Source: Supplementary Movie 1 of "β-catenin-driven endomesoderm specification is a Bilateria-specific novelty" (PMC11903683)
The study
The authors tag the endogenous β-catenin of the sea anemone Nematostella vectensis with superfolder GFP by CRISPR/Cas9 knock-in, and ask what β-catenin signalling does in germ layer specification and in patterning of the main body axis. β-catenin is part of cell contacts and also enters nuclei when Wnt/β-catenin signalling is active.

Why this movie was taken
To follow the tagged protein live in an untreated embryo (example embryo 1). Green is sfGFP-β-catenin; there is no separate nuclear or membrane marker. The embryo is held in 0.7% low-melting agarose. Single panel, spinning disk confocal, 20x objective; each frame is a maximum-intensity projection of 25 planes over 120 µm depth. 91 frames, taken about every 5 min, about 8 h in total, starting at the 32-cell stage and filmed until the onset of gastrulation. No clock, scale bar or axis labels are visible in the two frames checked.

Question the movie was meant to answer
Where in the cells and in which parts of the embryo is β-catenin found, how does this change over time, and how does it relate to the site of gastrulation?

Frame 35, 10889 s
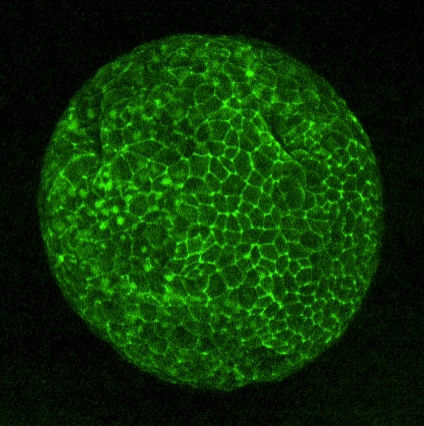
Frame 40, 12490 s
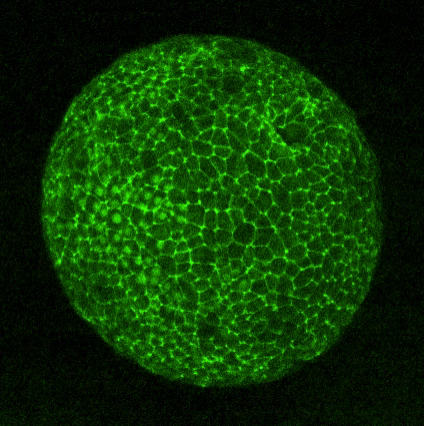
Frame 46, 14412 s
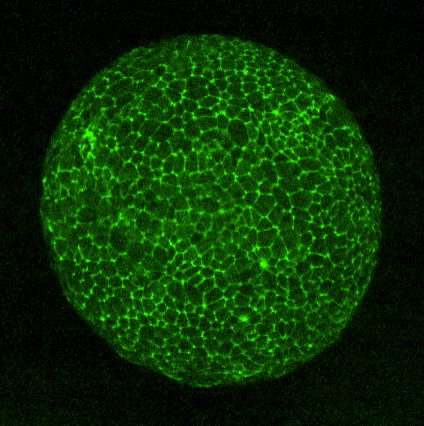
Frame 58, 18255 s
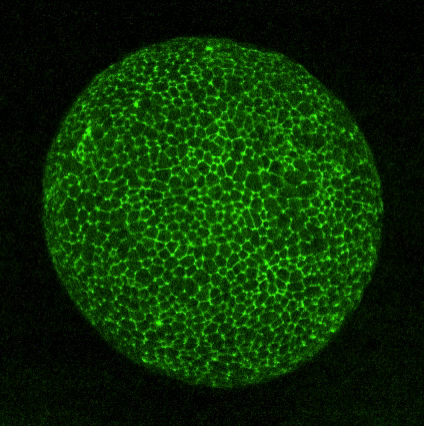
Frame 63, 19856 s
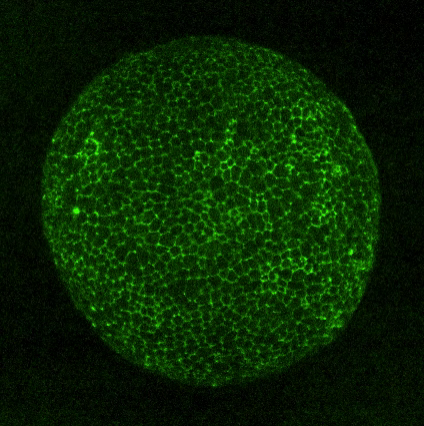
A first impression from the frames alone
A transient cleavage fold seems to leave a lasting junctional scar that creases again hours later. Seen: a crease opens here around frames 34-35 and flattens. A compact cluster of dense β-catenin contacts appears at about the same place by frame 44, opens into a ring around frames 60-65, and persists to the end. It sharpens into a crease again around frame 85. The negative-side fold also leaves a patch of small, densely joined cells as it closes (frames 42-46). Inference: folding may leave a mechanical or junctional memory. The signalling-side cluster never spreads, so local dense junctional β-catenin is not enough to start a gastrulation-like domain in that context. My notes treated the crease, the cluster and the late crease mostly as separate events.

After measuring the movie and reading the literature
One closed embryo crease leaves bright contacts
In one sea anemone embryo a crease seen during cleavage closed where a small knot of unusually bright cell contacts then formed, faded once, returned and lasted about two more hours, but this happened at only one of three closed folds examined in two embryos, so it does not show that folds in general leave scars.

The claim that a fold leaves a lasting scar of contacts holds at 1 of 3 closed folds in two untreated embryos, and the test it most needs, that cells lining the crease become the cluster, was not passed. Optical flow run forward from the crease ends about 20 px above the cluster, at places no denser than 5-16% of random lines in most frames tested. Backward flow from the cluster does end near the crease (85% of points within 8 px, random 1.7%), but the two were already close before tracking.

What is seen is a succession in one place. In Movie 1, on the side with early nuclear beta-catenin, a crease is open in frames 34-38. As it flattens, a line of contacts is visible at 40-42 and condenses by 43 into a compact bright cluster. Compared with tissue at the same distance from the rim, it is the densest patch of the embryo in frames 44-49 and 54-62, about 45-50% brighter than matched tissue at 60-65.

The first account needs three corrections. The patch vanishes at 50-53, when cells there are large and rounded, and returns at 54-56. This resembles the reported loss and return of polarity proteins at Nematostella contacts with each division. The crease of frame 34 is not the beginning: a cleft at 25-26, a slit at 28 and a bright clump at 29-32 are already there, so an older irregularity could underlie both crease and cluster. And the late crease at 83-87, when the patch has weakened, is offset and belongs to a broad dent of the wall during gastrulation; its line tracks back near the cluster, but memory is not needed to explain it.

The negative-side fold leaves small dense cells only briefly. The left fold of Movie 2 is seen in several bouts through frame 52 and flattens without a cluster, at the fixed or the flow-moved site. Movies 3 and 4 are drug-treated and not a matched test.

The authors' figures of this embryo show the spot unmarked, and nothing on it was found in the text or review file. Related papers cover strain-triggered invagination, folding from excess junctions and transient wrinkles.

Crowding of cells at an irregular spot is my best reading, at about even odds. Cause, cell descent and mechanical memory are untested; projection of stacked contacts and chance remain open. The patch not becoming a gastrulation site says little about sufficiency, because it is small and lies in tissue of another fate.

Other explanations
(a) Fold-induced mechanical or junctional memory that promotes the later crease. For: nearness in place; late line tracks back near the cluster. Against: 1 of 3 folds; offset late crease within a broad dent during gastrulation; no force or myosin data. About 10%.
(b) Chance nearness of an unrelated cluster. For: n of 1, forward tracking fails, other dense spots exist without a known fold, e.g. (268,269) z 3.3 in or near the future gastrulation domain and (240,210) z 3.2 near the image centre. Against: contact line visible through closure at 40-43; highest peak. About 15%.
(c) Projection artefact: residual dent or tilted wall stacks contacts in the maximum projection. For: site is near the rim, no z-stack. Against: resolved ring at 59-67 and rim-matched z of 5-8. About 15%, more for the line at 83-87.
(d) Dying cell or debris pinched off in the fold: fits the compact body at 43-48, not the later ring. About 10%.

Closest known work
Nearest: PMC9012326 (opened, passages): reviews that Nematostella Par3/Par6 leave contacts at mitosis and return afterwards (Ragkousi et al. 2017, not opened). Same: contact components lost and rebuilt each division, like frames 50-54. Differs: no folds or lasting clusters.
PMC9754125 (opened, passages): imposed strain on Nematostella blastulae triggers myosin-dependent invagination and beta-catenin phosphorylation; shape recovery mostly elastic. Differs: no natural fold or contact scar.
PMC11321041 (opened, passages): excess adherens junctions give ectopic folding in Drosophila moat mutants. Differs: genetic, no earlier fold.
PMC5155528 (opened, passages): sea urchin blastulae wrinkle and smooth out. Differs: no lasting trace in the passages read.
PMC4476184 (opened, passages): weak junctions and irregular cleavage in early Nematostella.
From memory only, a lead: Fritzenwanker et al. 2007, pulsating invaginations of the cleaving embryo. What is left as new: one instance of a dense contact patch at a closed crease.

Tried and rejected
Dark-ridge detector for timing folds: failed its positive control (did not flag the visible crease at 34-38) and is not used. Watershed cell areas: 4-10 cells per box, medians inconsistent, so smaller cells are not shown. Forward flow from the crease to the cluster: came out against descent. Not possible here: single-cell lineage, as frames are 5 min apart and cells round up in 50-53; myosin, tension or depth measurement, as only projections of one label exist.

